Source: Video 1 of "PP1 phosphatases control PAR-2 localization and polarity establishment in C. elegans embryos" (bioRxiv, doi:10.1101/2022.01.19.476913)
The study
The authors film early C. elegans embryos and use mutants and RNA interference to ask whether phosphatases play a part in cell polarity, alongside the better-studied kinases. PKC-3 is a polarity kinase that phosphorylates the polarity protein PAR-2; GSP-2 is a catalytic subunit of the phosphatase PP1.

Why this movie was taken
It compares PAR-2 in embryos with normal or impaired PKC-3, with and without depletion of GSP-2. Green is GFP-tagged PAR-2. Four panels, one embryo each: top row, gfp::par-2 with otherwise normal PKC-3; bottom row, the temperature-sensitive mutant pkc-3(ne4246) carrying gfp::par-2; left column, control RNAi; right column, gsp-2(RNAi). RNAi was by feeding, with worms kept at 24 °C. Fluorescence images are at the embryo's midplane, one every 10 s, beginning in the one-cell embryo during the early polarity establishment phase; no clock is printed. Anterior is left, posterior right. Scale bars 5 µm.

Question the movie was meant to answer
Where is PAR-2 in each of the four conditions, and does its distribution change over time?

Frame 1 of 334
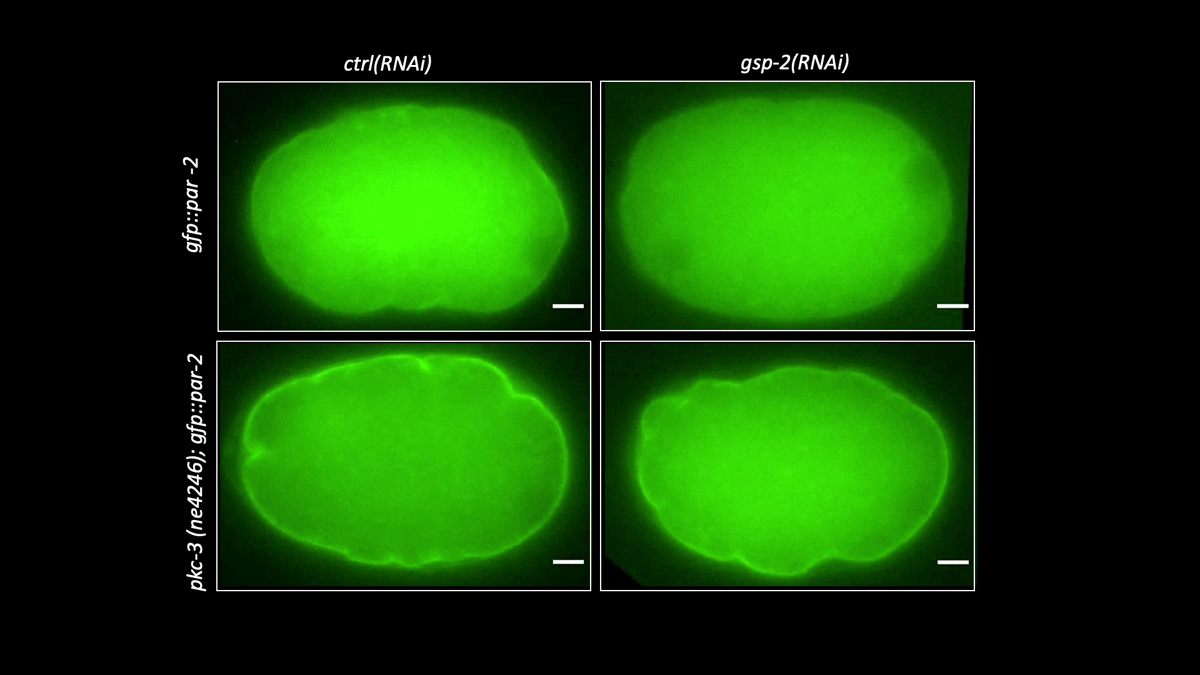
Each panel holds a one-cell *C. elegans* embryo beginning to set up its head-to-tail axis. From other work, PKC-3, acting with PAR-6, PAR-3 and CDC-42, phosphorylates PAR-2 and keeps it off the membrane. The sperm-derived centrosome near the future posterior then triggers actomyosin flow toward the anterior, and PAR-2 loads onto the posterior cortex and, through PAR-1, helps exclude the anterior proteins. A phosphatase could oppose PKC-3 by returning PAR-2 to its membrane-binding state; depleting GSP-2, alone or with PKC-3 impaired, tests whether PP1 does this.

With normal PKC-3, both embryos still hold most GFP::PAR-2 in the cytoplasm. The control has only a faint posterior cortical line, perhaps the start of a domain, and the gsp-2(RNAi) embryo has no clear one. A dim area near its posterior pole is probably the paternal pronucleus, which excludes PAR-2.

In both pkc-3 mutants, PAR-2 already lines the whole cortex, anterior included, as expected when the kinase no longer removes it. GSP-2 depletion has not abolished this loading, though the rim stands out less from the cytoplasm than in the mutant control. Cortical furrows, clearest in the mutants, suggest active actomyosin contraction. One embryo per condition makes small differences tentative.

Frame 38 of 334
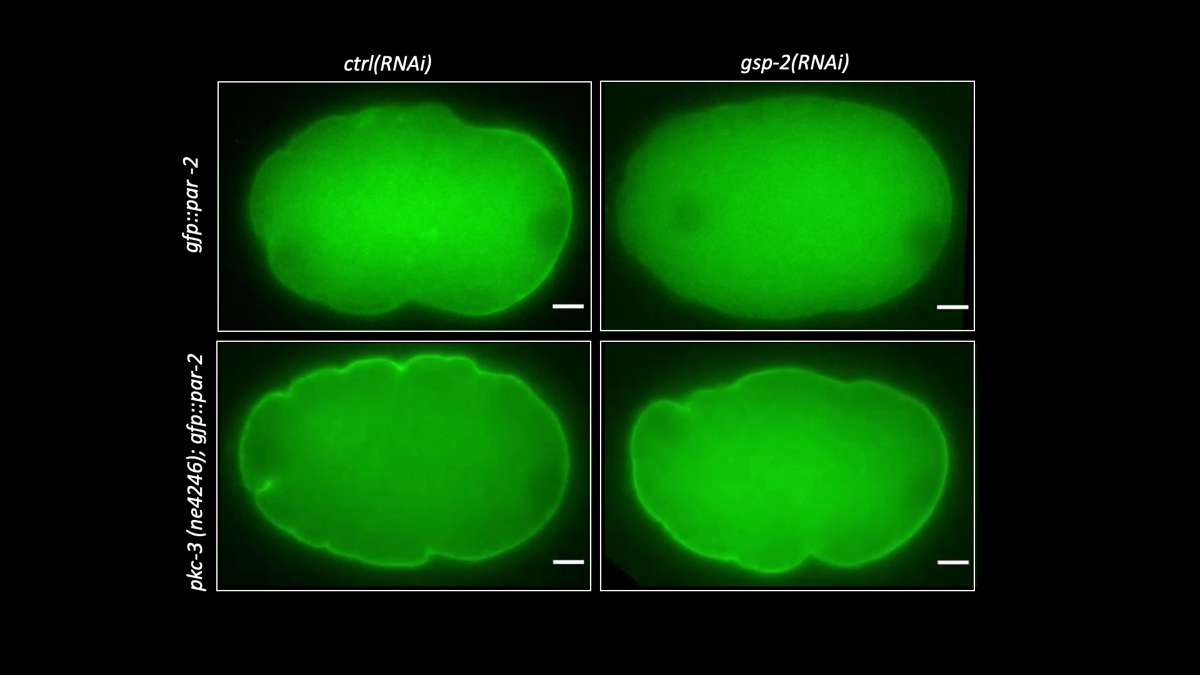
The control embryo is now establishing polarity: PAR-2 has loaded onto the posterior cortex as a continuous domain reaching the mid-embryo constrictions, while the anterior cortex stays nearly free of it. The smooth posterior and indented anterior suggest that contractile actomyosin has withdrawn forward.

The gsp-2(RNAi) embryo still keeps PAR-2 cytoplasmic, although its pronuclei, dim because they exclude PAR-2, are now distinct near opposite ends. Its cortex does contract: shallow ruffles form and move on both flanks before the outline smooths. Cell-cycle delay seems an unlikely sole explanation for the missing PAR-2, and contractility is not absent, but weaker or less organised cortical flow could contribute alongside persistent PAR-2 phosphorylation.

Both pkc-3 mutants retain PAR-2 around the whole cortex while their furrows reposition, so contractility continues without clearing anterior PAR-2. With GSP-2 also depleted, the rim remains and is clearer than before. PAR-2 can therefore load without normal GSP-2 levels once PKC-3 is impaired, consistent with PP1 opposing PKC-3. The cytoplasmic dimming in all panels may be bleaching or display scaling, so it is not evidence of PAR-2 loss.

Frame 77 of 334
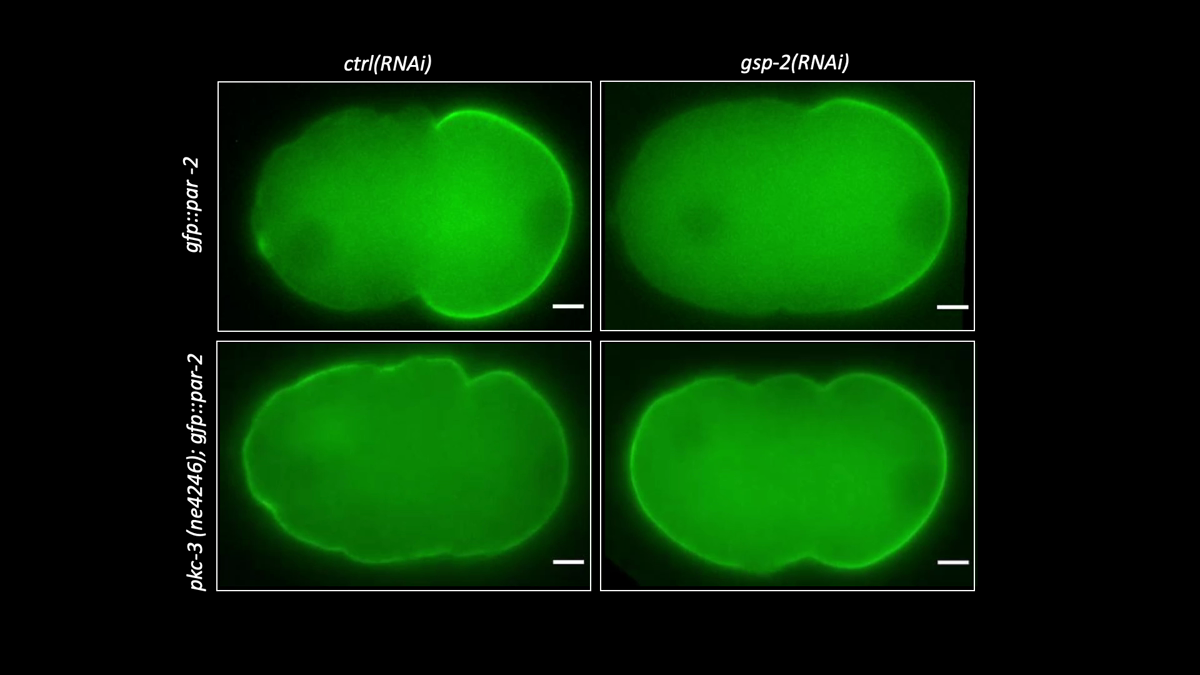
The gsp-2(RNAi) embryo with normal PKC-3 now starts to polarize: PAR-2 loads first on one flank of the posterior cortex, then forms a fainter posterior cap than the control's, with a gradually fading edge and a shallow furrow beside it. The paternal pronucleus lies toward the other flank as loading begins, so its position does not obviously explain the side chosen, although the centrosomes are not seen. Loading in this embryo is late, not blocked. Residual GSP-2, another phosphatase, or microtubule protection of PAR-2 from PKC-3 could explain why it still happens. Another gsp-2(RNAi) embryo in this study, given a diluted dose, loads PAR-2 with normal timing, so the lateness may reflect dose or one individual.

The control consolidates its domain. PAR-2 brightens behind the deepening pseudocleavage furrow and ends sharply there, consistent with flow and mutual exclusion. A small anterior PAR-2 patch beside the maternal pronucleus does not spread.

Both pkc-3 mutants keep PAR-2 at both poles while their furrows shift; in the single mutant the anterior rim is, if anything, slightly the stronger. In the double-deficient embryo PAR-2 is clear at both ends and weaker along the furrowed middle of one flank, perhaps where contractile cortex gathers. Impaired PKC-3 thus still allows anterior loading despite GSP-2 depletion.

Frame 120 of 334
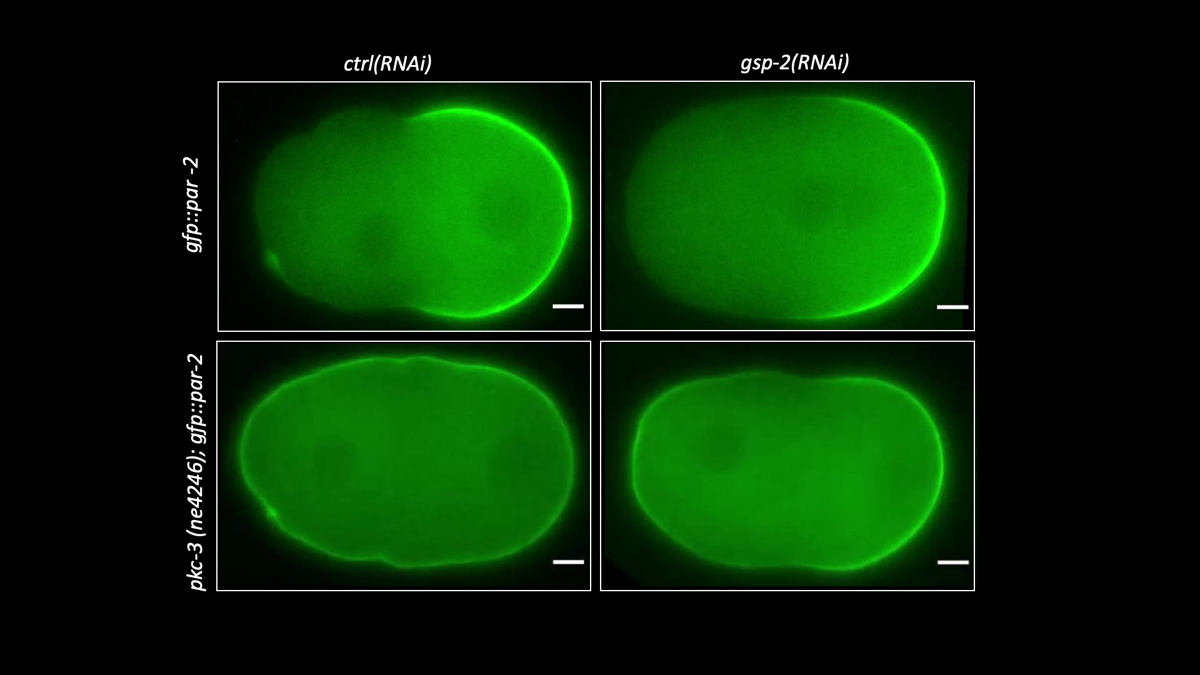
The wild-type-kinase embryos are passing from establishment to maintenance as pronuclei migrate and pseudocleavage relaxes. In gsp-2(RNAi), PAR-2 loads onto the second flank and brightens into a cap across the whole posterior pole, though its edges still fade gradually. The maternal pronucleus crosses slowly, then rapidly meets the paternal one in the posterior half, probably by dynein-driven transport along sperm-aster microtubules. The control's pronuclei are still separate, so general cell-cycle delay is even less likely to explain the late PAR-2 loading. The cap's growth as the cortex smooths suggests that PAR-2 self-recruitment and residual phosphatase activity can build it without a deep furrow.

In the control, PAR-2 remains strong and posterior as the furrow opens. The persistent anterior patch now looks like a small protrusion, perhaps polar-body-associated, rather than a cortical domain.

Both pkc-3 mutants flatten their furrows, and PAR-2 stays at both poles. The double-deficient embryo begins to differ from the single mutant: by the end its posterior rim is about 1.3 times as bright as its anterior rim, the first sign of a posterior bias, while the single mutant's poles are about equal. It also remains weaker along one mid-flank, so relaxed contractility has not evened out its rim. A sudden focus change in the single mutant means the speed of its smoothing cannot be read.

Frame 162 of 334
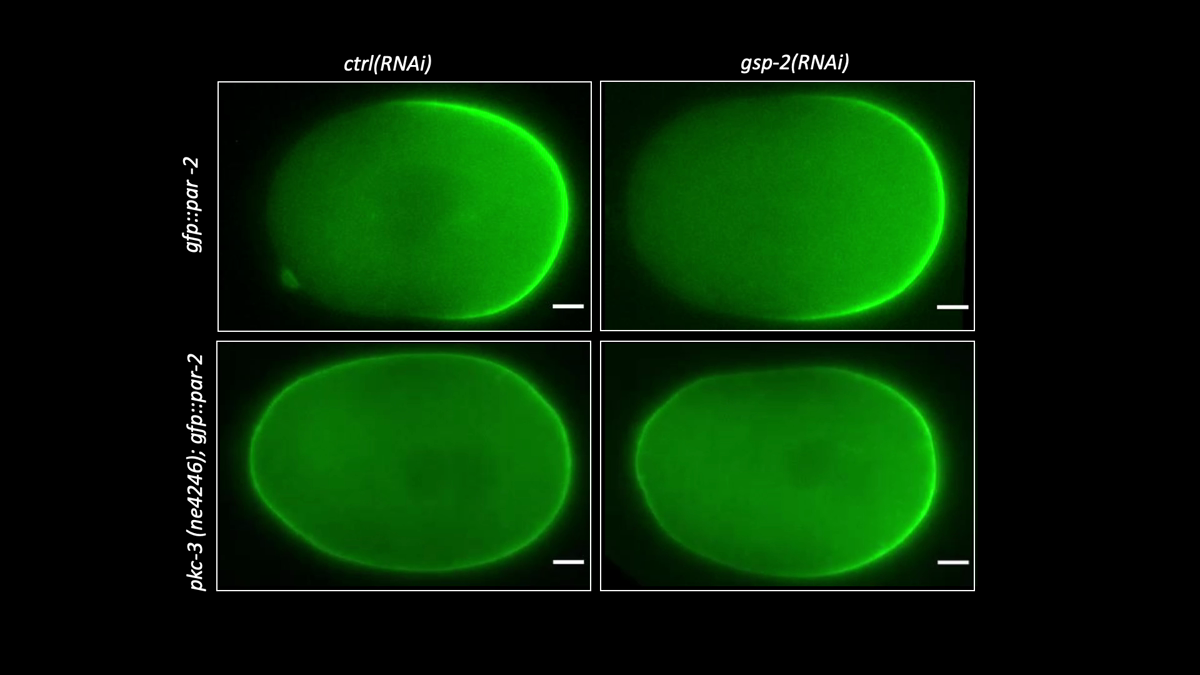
The embryos with normal PKC-3 now maintain polarity without a pseudocleavage furrow. In the control, the pronuclei meet posteriorly, then move to the centre, while PAR-2 stays posterior with a softer edge. Small PAR-2 spots flank the joined pronuclei and come to lie closer to the long axis, probably marking centrosomes as the complex rotates. A brief streak running inward from the posterior cortex may be membrane pulled by microtubule-linked dynein. The anterior patch rounds into a small ring, strengthening the polar-body reading.

The gsp-2(RNAi) embryo keeps its cap, so late-loaded PAR-2 is stable. Its pronuclear complex centres and its dim shadow then fades, probably as the nuclear envelopes break down, ahead of the control.

In both pkc-3 mutants the pronuclei meet just posterior to the middle as the cortex smooths. The double-deficient embryo's posterior bias grows until that rim is about 1.8 times as bright as the anterior one, which dims but remains. The single mutant gains only a slight bias, about 1.2-fold, with a clear anterior rim. A weak posterior cue or residual kinase activity may thus act in both, and GSP-2 depletion goes with a stronger response, though one midplane cannot establish it.

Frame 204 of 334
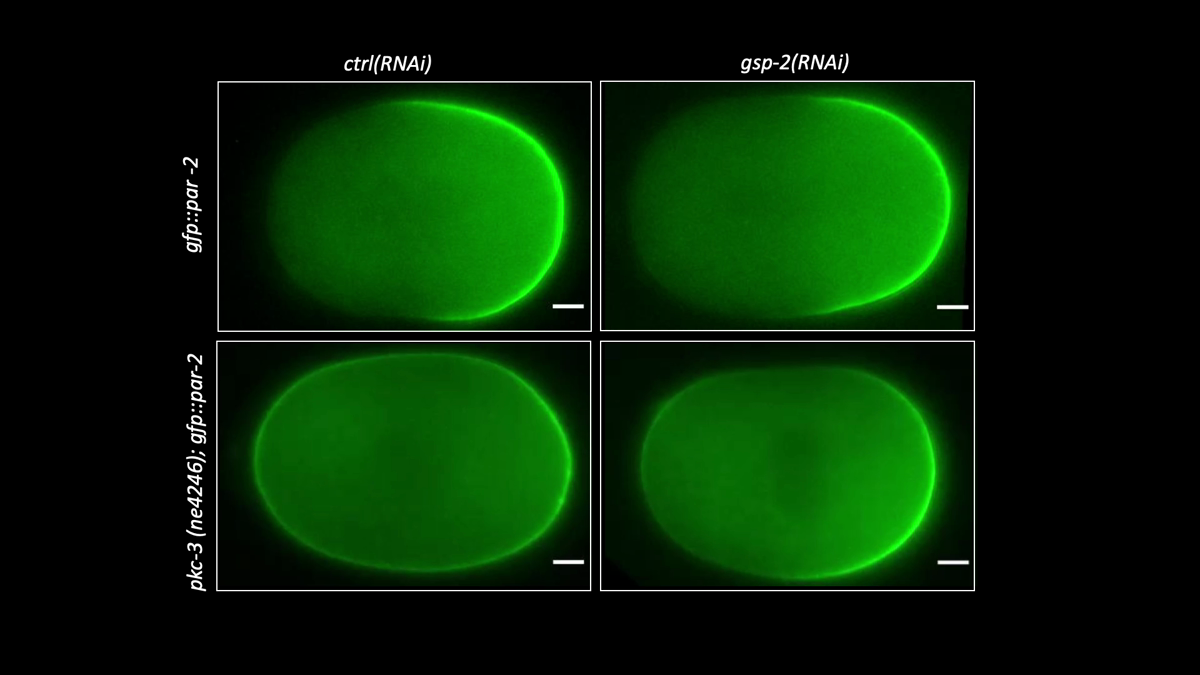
The doubly impaired embryo is sharpening a posterior PAR-2 domain: its anterior rim fades into the cytoplasm while the posterior cortex, especially one flank, stays bright, until the posterior rim is about 2.5 times the anterior. Uniform bleaching would not create this difference between poles, and it grows both before and after one sudden focus-like dimming. The pkc-3 single mutant also leans posteriorly now, about 1.6-fold, but keeps a distinct anterior rim. Probably the temperature-sensitive kinase retains some activity: alone it gives only a weak bias, and with less GSP-2 to reverse its phosphorylation it is enough to clear anterior PAR-2. Impaired PKC-3 and reduced PP1 would thus partly rebalance each other.

In the doubly impaired embryo two pronuclear shadows become visible and settle side by side across the short axis, as expected if the centrosomes align lengthwise. The control loses its central shadow early in the interval, probably as its nuclear envelopes break down. The single mutant's shadow centres, turns across the short axis and is only fading at the end, while the double-deficient embryo's is still clear.

Both embryos with normal PKC-3 maintain posterior PAR-2. In gsp-2(RNAi), one flank straightens at the end and its PAR-2 edge retreats posteriorly, perhaps an early cortical change before cytokinesis.

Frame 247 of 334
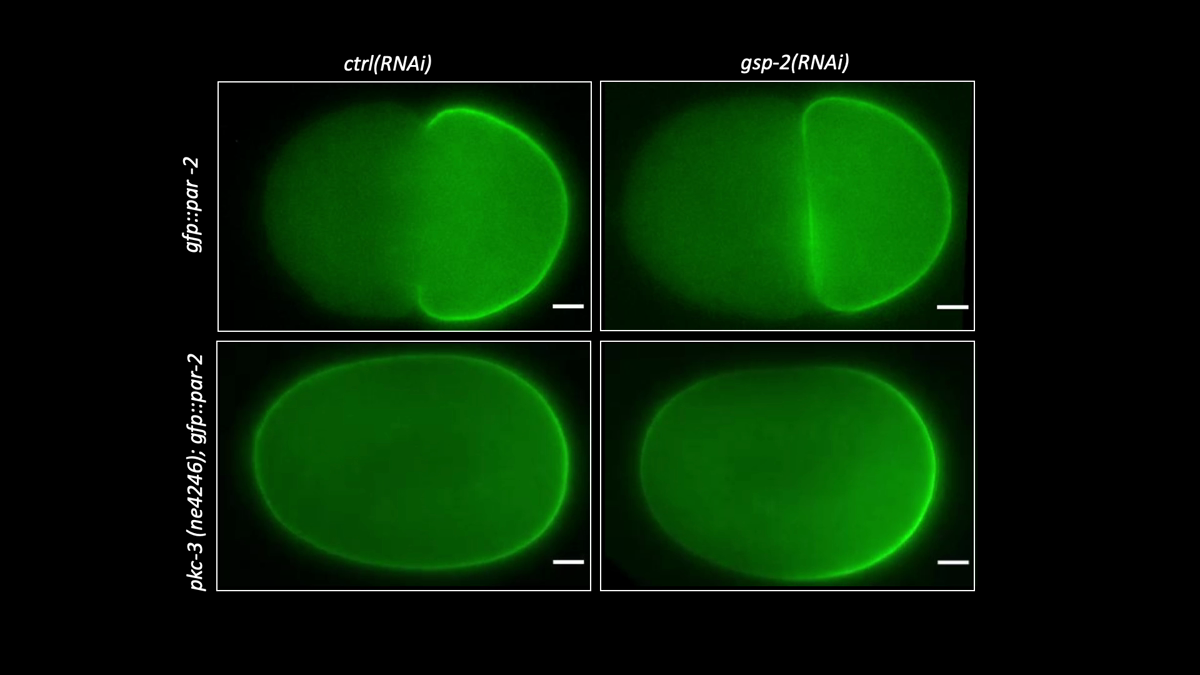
The embryos with normal PKC-3 now turn their polarity into two unequal cells. In gsp-2(RNAi), the flank that had begun to straighten furrows first; its furrow then ingresses mainly from that side and spans the embryo, while the control is only starting to pinch both flanks. Such one-sided ingression is normal in zygotes and depends on uneven myosin activity around the ring (PMC12013513). In both, the furrow forms near the PAR-2 boundary, so the smaller posterior daughter, P1, receives nearly all the cortical PAR-2 and the brighter cytoplasm. PAR-2 also marks the new partition, probably on P1's membrane, though two apposed membranes cannot be separated here. As cortical PAR-2 weakens relative to P1 cytoplasm, some may be released at mitotic exit. The late-loaded gsp-2(RNAi) domain thus still supports asymmetric inheritance.

Neither pkc-3 mutant furrows yet. The single mutant's faint central shadow disappears first and the double-deficient embryo's soon after, probably at nuclear envelope breakdown, about 2 and 2.6 minutes later than in the control. The double-deficient embryo keeps its strong posterior bias; the single mutant keeps PAR-2 at both poles, moderately stronger at the posterior one.

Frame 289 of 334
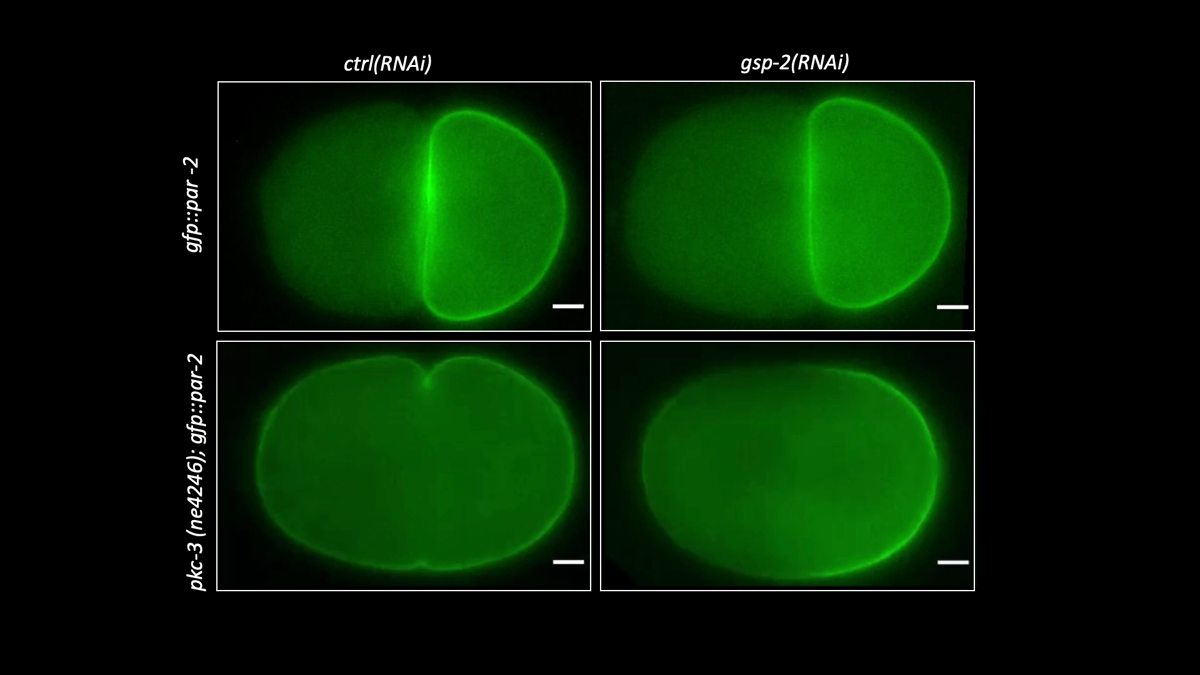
The control zygote completes its unequal division: furrows close from both flanks, probably as an actomyosin ring constricts, and the smaller P1 inherits the PAR-2-rich cortex and brighter cytoplasm. PAR-2 follows the ingressing membrane and becomes brightest along the new partition, perhaps through cortical gathering or membrane folding as the furrow closes. In gsp-2(RNAi), the partition straightens while PAR-2 stays confined to P1, so its late-formed asymmetry survives this division. Both panels then hold their last image, gsp-2(RNAi) from about a third of the way through and the control near the end, so neither reports what follows.

The pkc-3 single mutant now begins cytokinesis, furrowing more deeply on one flank, just posterior to mid-length. PAR-2 lines both sides of the furrow and both future daughters; the posterior one keeps a somewhat brighter rim and slightly brighter cytoplasm. The division machinery can thus start furrowing without a sharp PAR-2 boundary, probably positioned by the spindle.

The double-deficient embryo has not furrowed. Its PAR-2 remains posterior along both flanks, with a faint anterior rim, so the partially restored polarity persists, although the posterior rim has weakened.

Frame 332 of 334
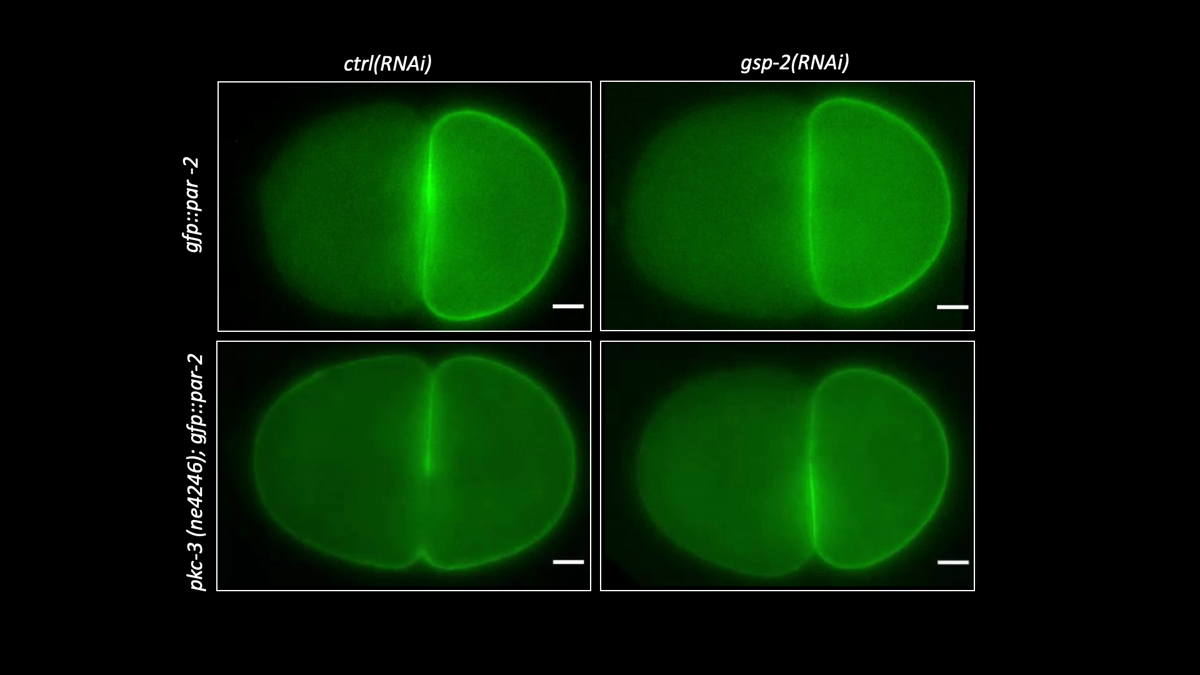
The doubly impaired embryo now converts its restored polarity into an asymmetric division. Furrows begin on both flanks near the PAR-2 boundary; PAR-2 is brightest along one as they meet, probably where cortex gathers or membranes overlap. The smaller P1 keeps the PAR-2 rim, while the anterior daughter's rim is almost gone, so cortical PAR-2 inheritance resembles that in embryos with normal PKC-3, although the two cytoplasms differ less in brightness. This fits residual kinase activity outweighing reduced PP1, although a GSP-2 effect on cortical flow or another PKC-3 target remains possible.

The pkc-3 single mutant's furrow cuts from one flank to about mid-depth, while the opposite notch hardly deepens. Both future daughters retain PAR-2 rims and similarly bright cytoplasm, so cytokinesis proceeds without segregating PAR-2, as described for this allele at 25 °C (PMC5563072). Its later standstill is a held last image, so it does not show failed cytokinesis. The normal-kinase panels are held throughout and add nothing about later PAR-2 stability.

